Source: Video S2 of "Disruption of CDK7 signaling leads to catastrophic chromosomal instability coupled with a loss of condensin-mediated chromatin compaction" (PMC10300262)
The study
The authors block CDK7 in human triple negative breast cancer cell lines, with small-molecule inhibitors or by gene disruption, and examine cell division, nuclei and chromatin.

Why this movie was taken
It is one of two live confocal movies, of vehicle (DMSO)- and THZ1-treated cells, made to follow chromosomes through division. The caption does not say which is which; this one is probably the CDK7 inhibitor THZ1 (75 nM), judged from file order and the look of the frames. The cells are MDA-MB-231 stably expressing histone H2B-GFP (green, chromatin), over a grey image that appears to be transmitted light. Imaging began about 30 h after treatment started, with drug or vehicle still present. One panel. The printed clock runs from 3:43 PM to 9:38 AM the next day, about 18 h; frames are probably about 5 min apart (estimated from the frame count). Scale bar 25 µm. The red arrows were added by the authors; their meaning is not stated.

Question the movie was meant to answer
What happens to chromatin and to cell division in these cells late in the treatment?

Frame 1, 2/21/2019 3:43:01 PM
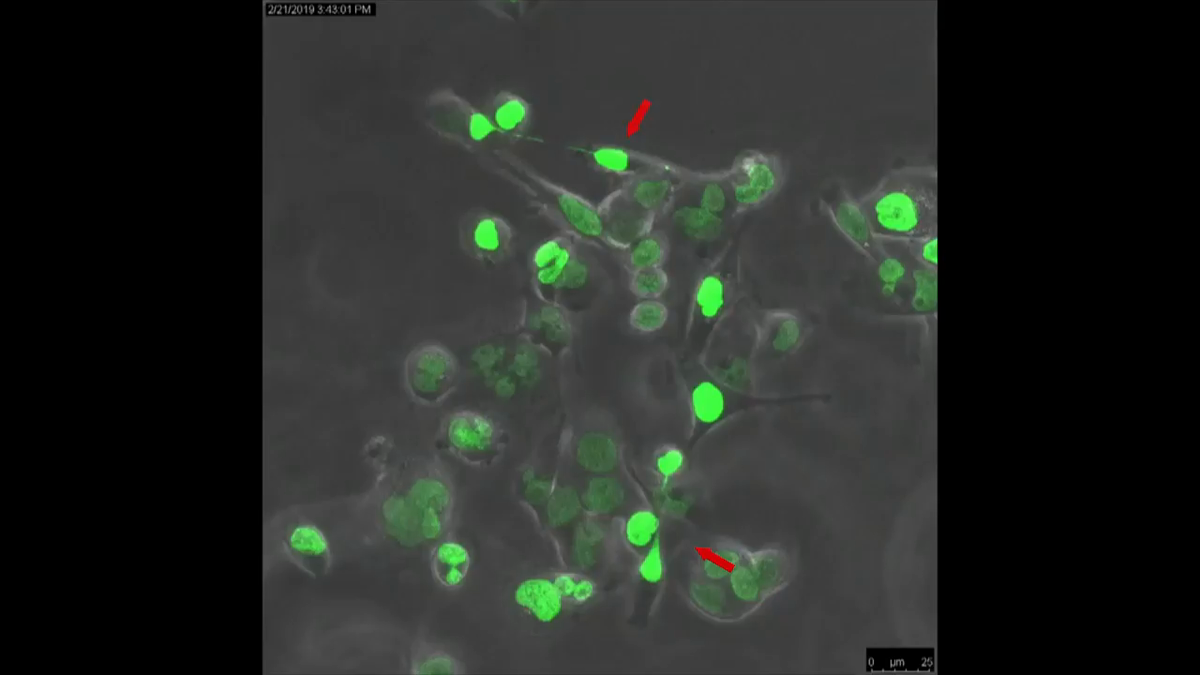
These are triple negative breast cancer cells whose chromatin is marked by H2B-GFP, a histone built into nucleosomes, while the transmitted-light image outlines the cell bodies. Normally such a cell condenses its chromosomes, aligns them, separates the sister chromatids completely, rebuilds two nuclei and cuts the cytoplasm between them. CDK7 supports this in two ways known from other work: it activates cell-cycle CDKs, including CDK1, and, within TFIIH, it phosphorylates RNA polymerase II to sustain transcription. The movie asks what fails after about 30 h, probably in the CDK7 inhibitor THZ1.

The population already carries the marks of failed divisions. Near the upper arrow, two nuclei taper toward each other into a fine H2B thread, so sister chromatin was probably never fully separated; the gap in the thread may be a break or a stretch out of focus. Near the lower arrow, two teardrop-shaped nuclei point tails at each other, suggesting a second bridge. Other cells hold several nuclei within one outline, or lobed nuclei with small satellites, as expected when cytokinesis or segregation fails. I see no clear metaphase plate, so most cells are in interphase. Differences in H2B-GFP brightness probably reflect reporter expression as well as compaction, so brightness alone does not indicate mitosis or death.

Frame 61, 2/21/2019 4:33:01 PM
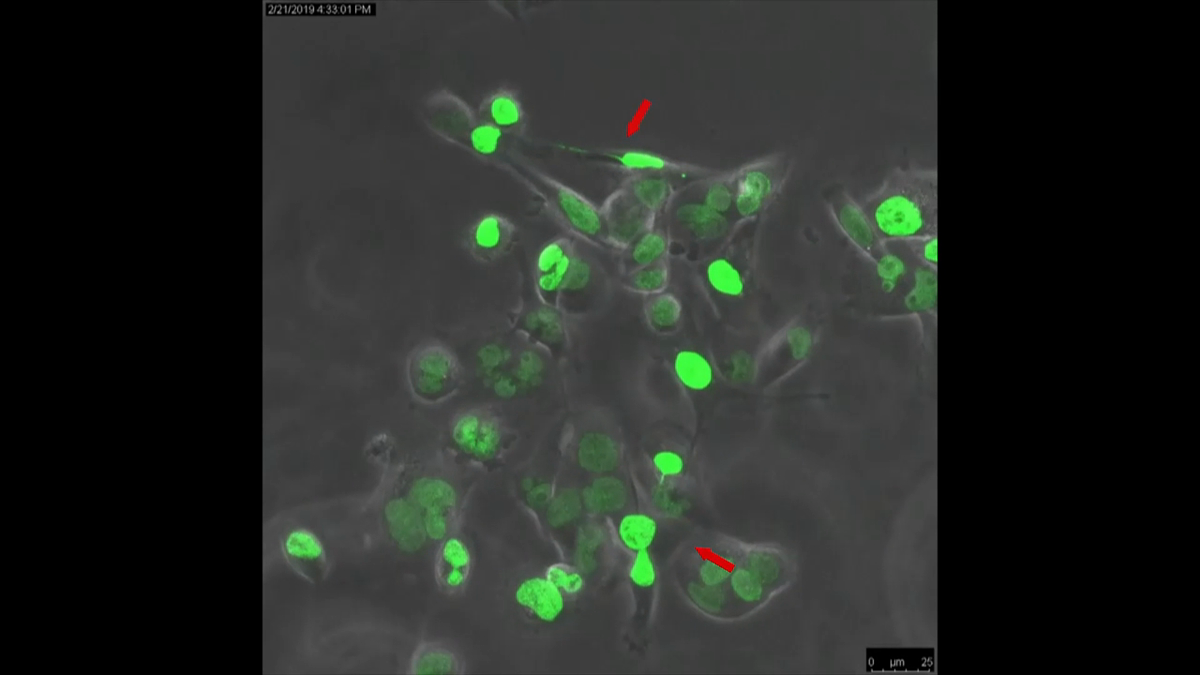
The bridged sister nuclei are changing shape without dividing further, as if crawling cells are pulling on chromatin that anaphase left unresolved. In the upper pair, the trailing H2B thread stays on the sister that is moving away, whose nucleus flattens and stretches along the cell's axis. The other sister has lost its pointed tip and rounded up, and the thread near it has faded. The bridge has probably come loose or snapped at that end, though thinning or loss of focus could look the same. A small chromatin speck travels ahead of the stretched nucleus, possibly a micronucleus-like fragment.

In the lower pair, both teardrop tails shorten, fitting recoil of a slackened or broken bridge. The lower tail now ends against the rounded nucleus lying between them; the frames cannot show whether they are joined.

No cell condenses its chromosomes or divides in these 50 minutes, and lobed and multiple nuclei persist, so these defects are stable interphase states in living, motile cells.

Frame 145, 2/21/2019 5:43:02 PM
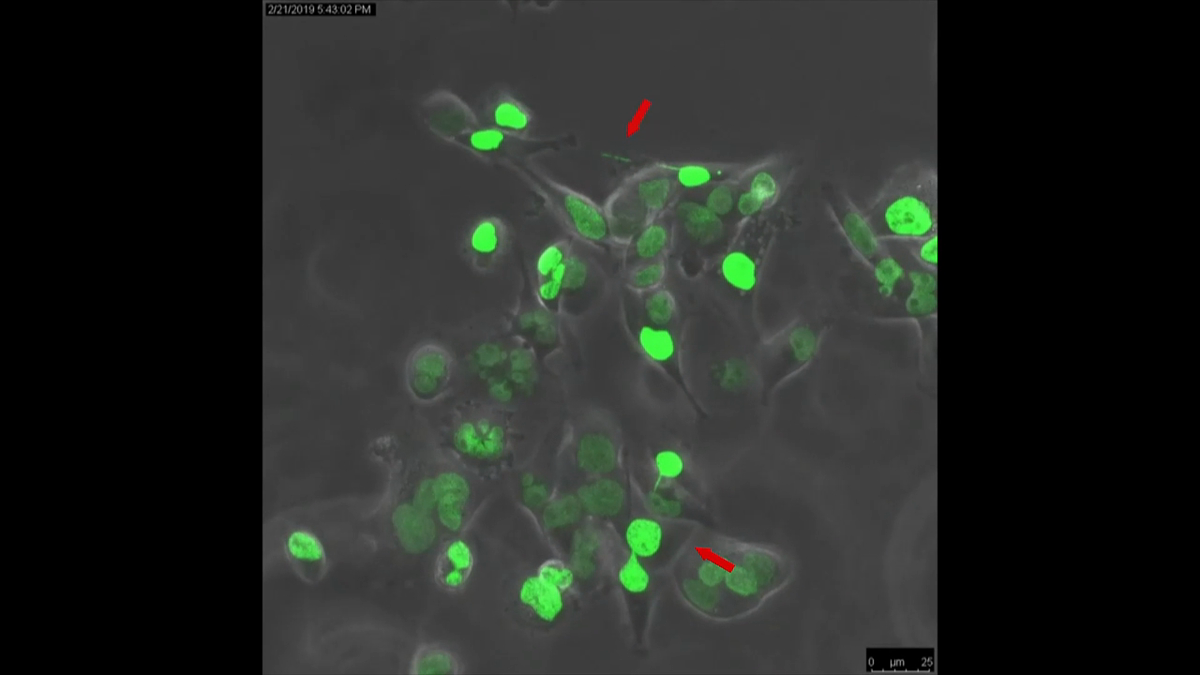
The upper sister cell that kept the bridge thread is crawling away and dragging it. The thread's far end has moved roughly 18 µm while the other sister has stayed put, which strengthens the case that the bridge came free at that side. As the load eased, the stretched nucleus recovered a compact, rounder shape. The gap between its short tail and the trailing segment may be a break or chromatin too thin or out of focus to detect.

In the lower pair, both teardrop bodies rounded while their tails thinned and lengthened. This weakens my earlier reading of recoil: they are probably still tethered, with the connection hidden by or joined to the rounded nucleus between them.

Another bright cell migrated about 20 µm, trailing a long process, so motility persists. The radially lobed nucleus stays clefted and textured, arguing for misshapen interphase chromatin over mitosis. No cell divides or visibly enters mitosis.

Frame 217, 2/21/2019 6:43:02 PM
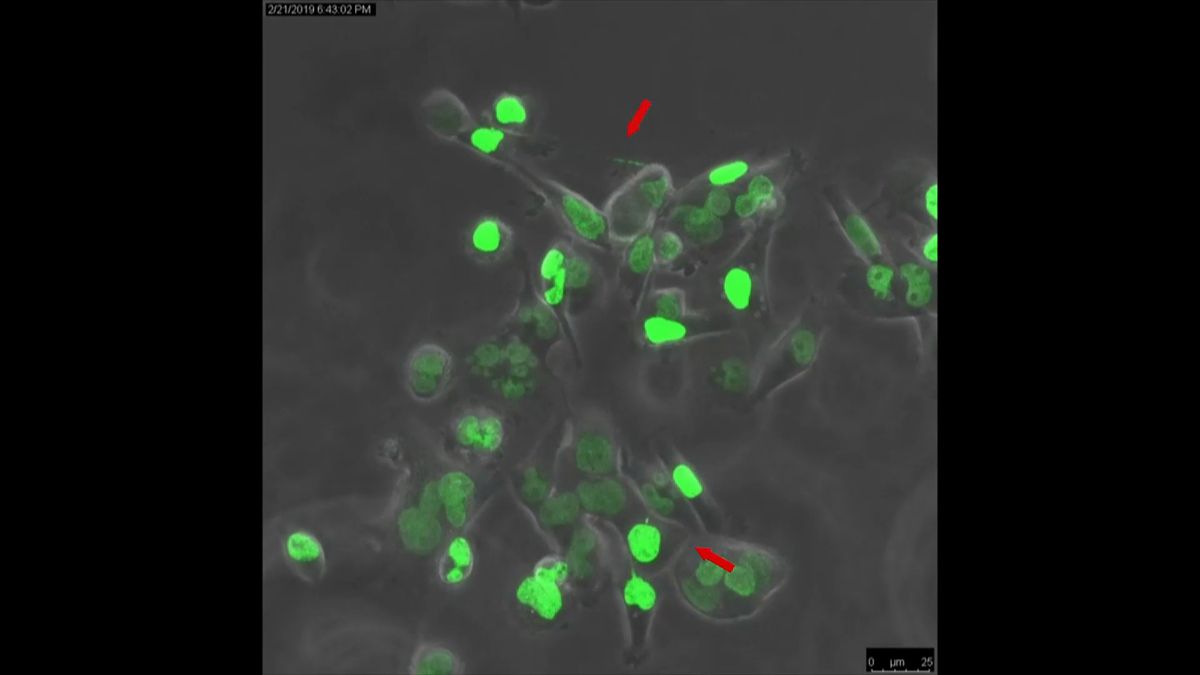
Both chromatin bridges now seem to be failing, probably because the cells keep crawling apart. In the lower trio, the upper nucleus lost its H2B tail at about 6:10, then moved off and elongated along its cell. A detached piece of that tail stayed behind and shortened into a spike at the rim of the rounded middle nucleus, as the released end of a bridge would recoil. The middle nucleus may be a bystander: when filming began, the lower nucleus's tail ran past its edge toward the upper one, so the bridge probably joins upper and lower nuclei and passes over or under it. A finer strand still shows between the middle and lower nuclei, stretching and thinning.

In the upper pair, the departing nucleus lost its tail and moved about 15 µm, mostly late, while the thread shifted only a few micrometres. This weakens my earlier reading of active dragging: the fragment is probably severed and lagging behind.

Another bright cell retracted one long process and extended another sideways, reorienting its nucleus. The clefted nucleus became more compact and bilobed as its cell rounded, but never formed a metaphase plate or visibly segregated its chromatin. I see no division.

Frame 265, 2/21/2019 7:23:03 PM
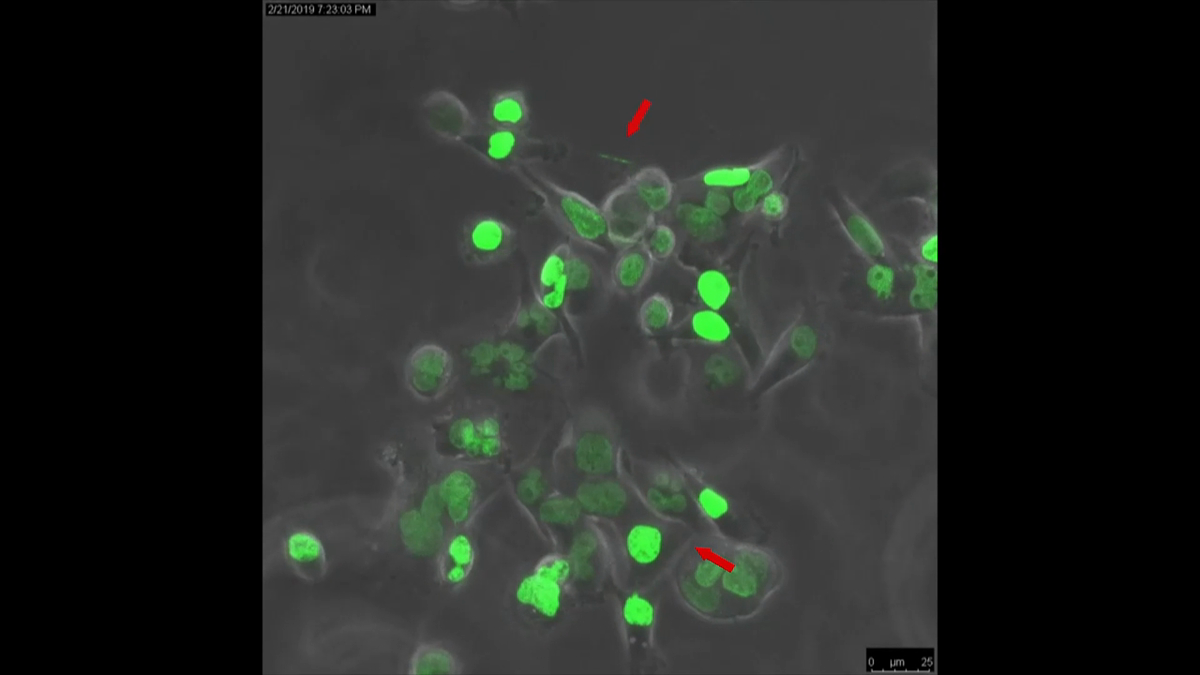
The sisters of the lower bridge are now moving apart with no visible H2B link, probably because crawling finished what anaphase did not. The lower nucleus moved about 8 µm from the middle one, and the strand between them disappeared, leaving a small point. The middle nucleus lost its spike, while the upper nucleus moved about 15 µm further off. Snapping seems likely, but chromatin too thin or out of focus to detect cannot be excluded.

The upper thread drifted about 6 µm away from the departing nucleus, which supports a severed fragment over active dragging.

The bilobed nucleus now resolves into about four rounded lobes as its cell loses its rounded outline and spreads. Without a metaphase plate or separating chromosome sets, this looks like a reshaped, lobulated nucleus, possibly after a failed mitosis before filming.

Two very bright nuclei now touch, but they came together by migration, one travelling about 20 µm, so they are not newly divided sisters. I see no cell divide.

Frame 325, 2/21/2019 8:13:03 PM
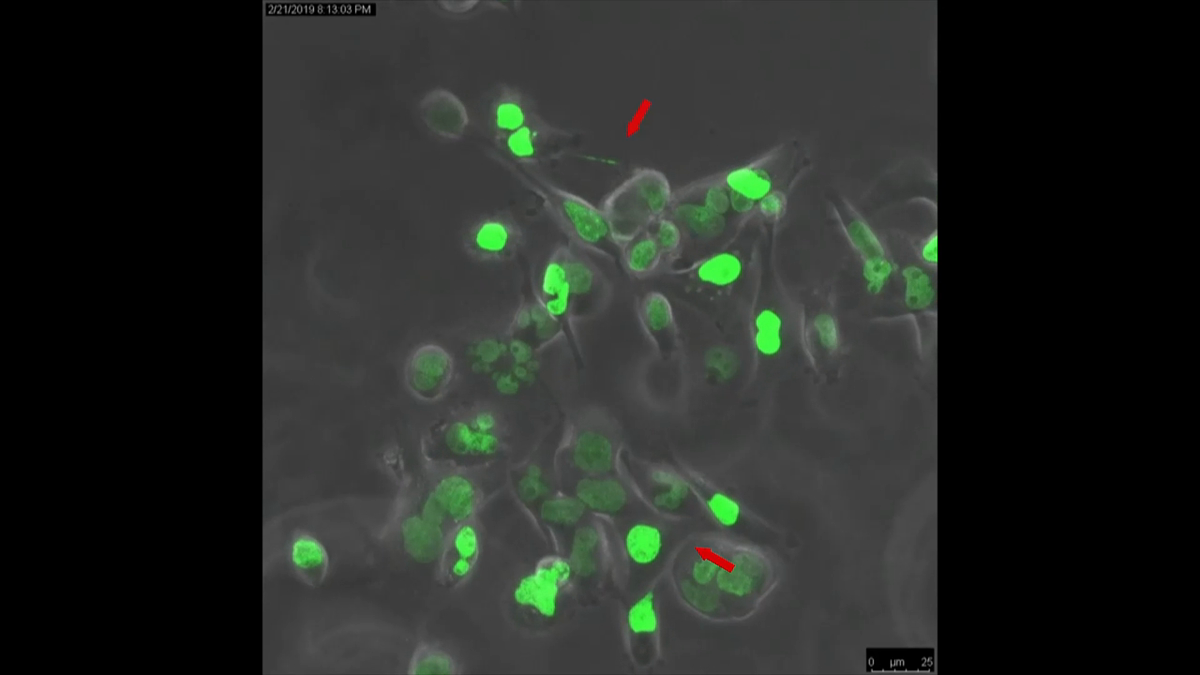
The cells remain motile in interphase, and crawling keeps reshaping their nuclei. The two touching bright nuclei have parted: one cell travelled about 25 µm, its nucleus becoming waisted along the cell's axis, while the other turned and flattened. The waist formed gradually without visible condensation or alignment, so it probably reflects deformation of a lobed nucleus rather than anaphase.

In the upper pair, the sister that stayed behind when the bridge failed pushed out a small H2B bud at about 7:45, and by 8:13 the bud stands nearly free of the nucleus. Known from other work, nuclear buds can form during interphase as well as from bridge remnants (PMC2851613); a speck that had been hidden over the nucleus would look similar.

In the lower group, the lower nucleus regrew a pointed tip toward the middle one, which stayed smooth and round. That weakens my claim of complete snapping; an undetectably thin tether may persist, though cell shape alone could draw out the tip.

The upper thread shifted about 7 µm toward a bright cell whose thin process lies roughly in line with it, possibly holding the remnant.

The dim multilobed nucleus now shows rounder, more discrete lobes, while the four-lobed one has regrouped, showing that abnormal nuclear shapes remain changeable without division. I see no mitosis.

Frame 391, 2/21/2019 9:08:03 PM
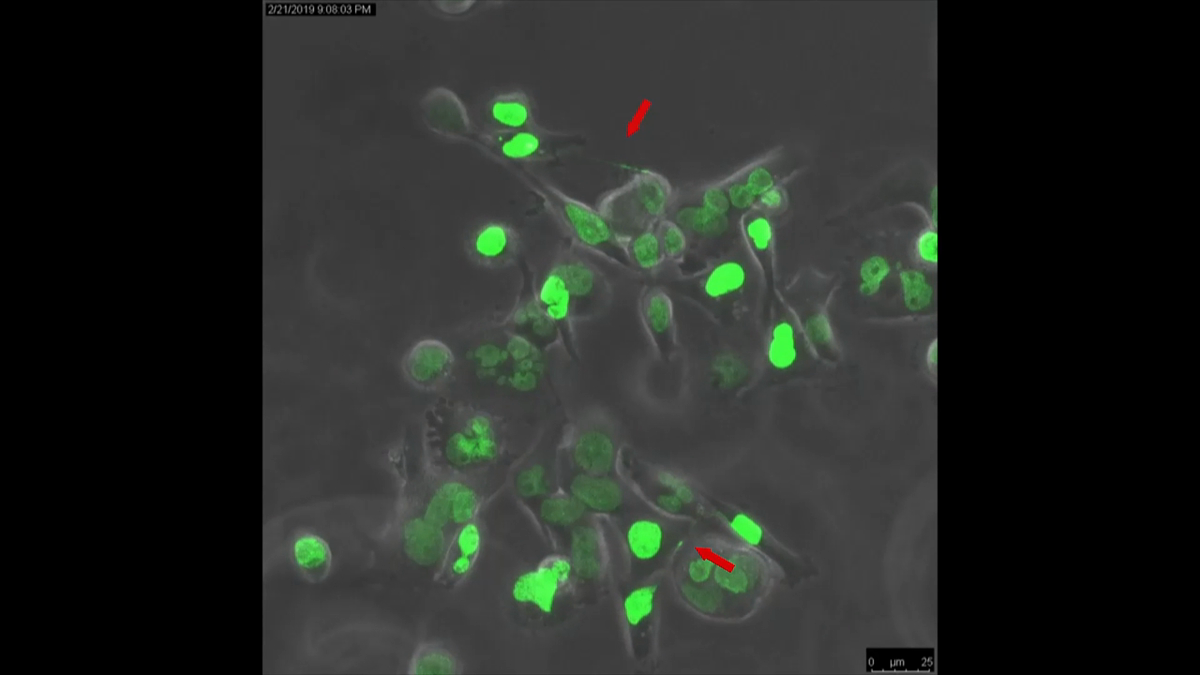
Hidden parts of the lower bridge are coming into view. At about 8:28 a speck of H2B appeared at the edge of the middle nucleus and moved roughly 7 µm away, becoming a short rod on the side facing the departing upper sister. Over the same half hour the upper sister, crawling away, showed a fine H2B tail on its trailing side. The lower nucleus keeps its pointed tip. Both sisters therefore still carry drawn-out chromatin with the rod between them, so the rod is probably a thicker stretch or broken piece of their bridge; I cannot trace it unbroken.

In the upper pair, the bud on the remaining sister became a separate H2B speck by about 8:28, a likely micronucleus formed without mitosis. The other sister slid about 20 µm off a cluster of dim rounded nuclei, narrowing as its cell elongated. The thread they left behind moved about 15 µm, mostly early, and now reaches the edge of the vacuolated cell. That is away from the bright cell, so my suggestion that the bright cell was drawing it in looks wrong; a strand pulled by neighbouring cells may carry it.

The waisted nucleus became lopsided but did not separate, further evidence against anaphase. The four-lobed nucleus drew together while its cell margin turned ragged. I see no mitosis.

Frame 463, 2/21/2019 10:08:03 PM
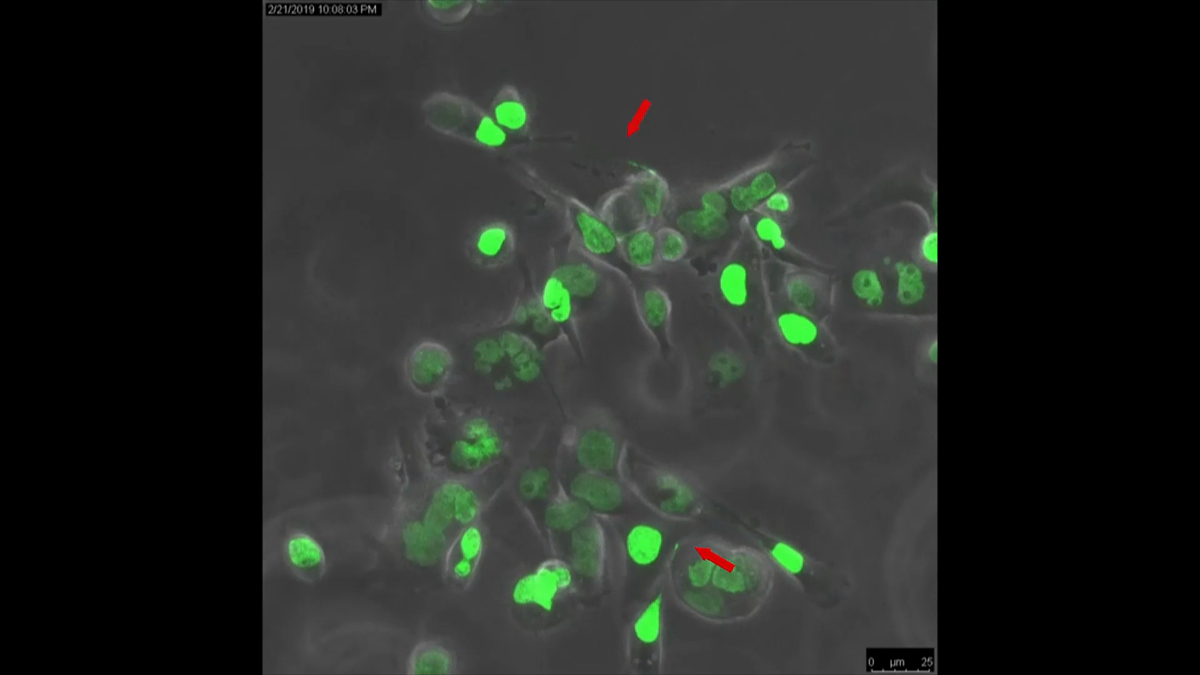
The remaining chromatin tether seems to be pulling on the lower nucleus of the former trio: as its cell shifted about 8 µm from the middle nucleus, its pointed tip drew into a long tail and the body became a teardrop. The tail lines up with the H2B rod rather than with the round middle nucleus, and the rod barely moved. This fits a bridge that runs past the middle nucleus, joining the lower nucleus to the upper sister, with the rod as its thicker part or remnant. The upper sister crawled about 20 µm further away and kept a faint H2B tail on its trailing side, stretched thinner along its process. Both ends of the bridge therefore still hold drawn-out chromatin, though I cannot see continuity to the rod.

The waisted nucleus rounded into a single oval by about 9:48, confirming a deformed interphase nucleus rather than anaphase. The departing sister of the upper bridge developed a small side lobe as its cell shifted, and one dim, lobed nucleus now appears as a horseshoe. The upper thread stayed against the vacuolated cell. I see no mitosis or division, so chromatin is still being reshaped by cell movement.

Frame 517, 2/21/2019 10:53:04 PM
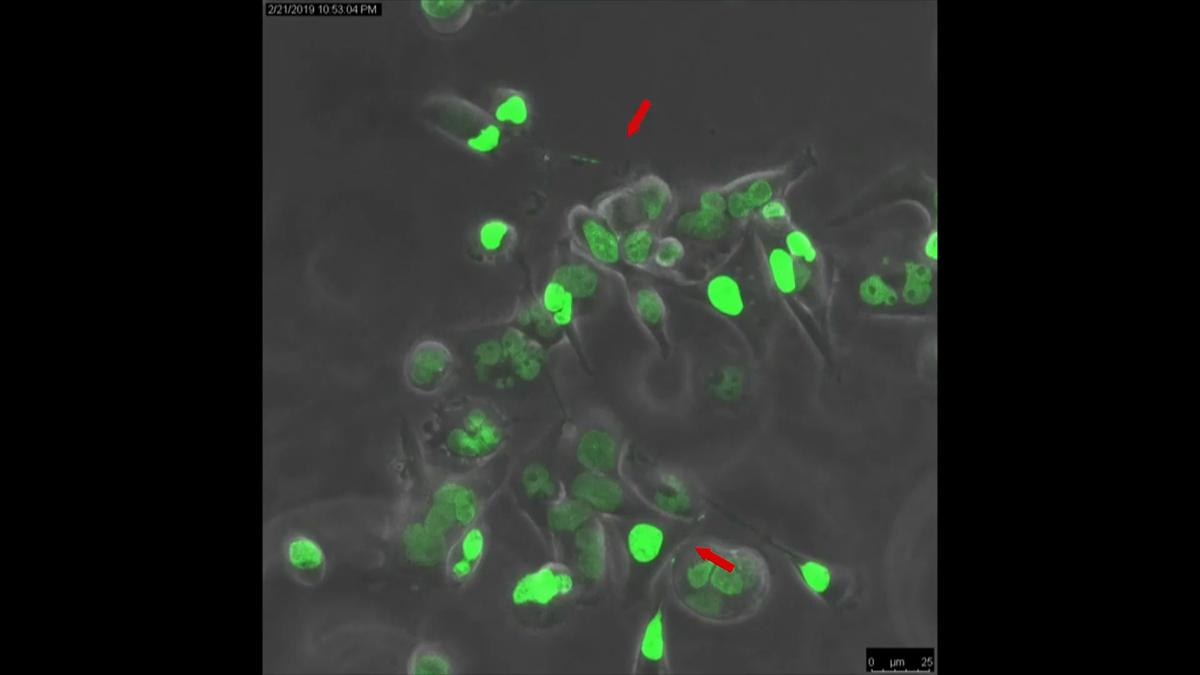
The lower chromatin tether still seems to carry force. In roughly the last 10 minutes the lower nucleus slid about 8 µm away and narrowed, keeping its tail, while the H2B rod, now little more than a dot, moved a similar distance in the same direction. This joint movement strengthens the case for a strand too thin to detect between them.

The upper thread left the vacuolated cell and travelled about 24 µm toward the upper bright pair, mostly between 10:23 and 10:38. That quick release, with little movement afterwards, suggests recoil along a strand anchored on that side, so my idea that neighbouring cells pull it by a strand fits better than free drift.

Another bright cell crawled about 26 µm and now lies beside the nucleus with the side lobe; they met by migration, not division. The small rounded cell beside the vacuolated one shrank and its chromatin looks more compact, possibly early death, though focus could contribute. I see no mitosis.

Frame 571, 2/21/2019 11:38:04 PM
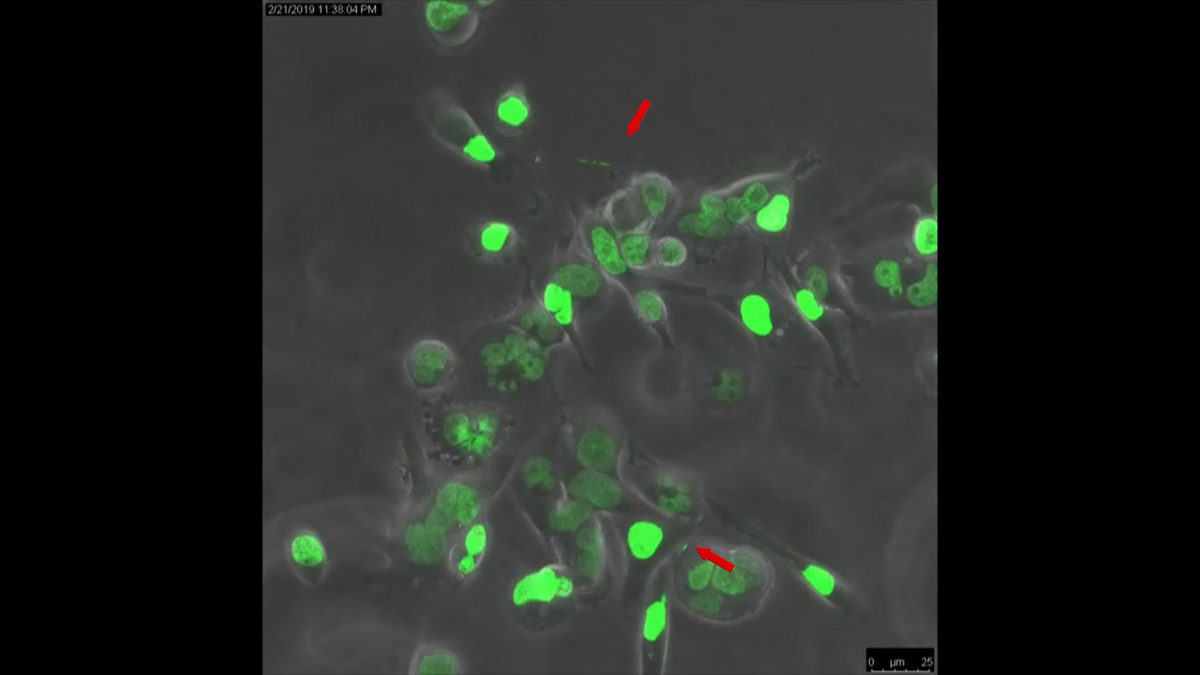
The two bright cells near the right-hand cluster are sliding past each other, which shows how freely these interphase cells still crawl. The larger nucleus travelled about 26 µm toward the dim multinucleated cell, mostly in the first 15 minutes, while the smaller one moved a similar distance the opposite way and uncovered a dim nucleus beneath. The larger nucleus then became notched and bilobed. It now lies over a small, weaker nucleus, so overlap may contribute, but it formed no plate or separating chromosome sets.

In the lower pair, the teardrop nucleus and the H2B rod moved away slightly together, then reversed together by about 10 µm between 11:13 and 11:23, and the nuclear tail shortened. This coordinated reversal supports a mechanical link. However, a thin cell process spans the two, so the rod may simply be carried within the same cytoplasm, without an intact chromatin tether.

The small rounded cell has not shrunk further or fragmented, weakening my suggestion of early death. The upper thread barely moved. I see no mitosis.

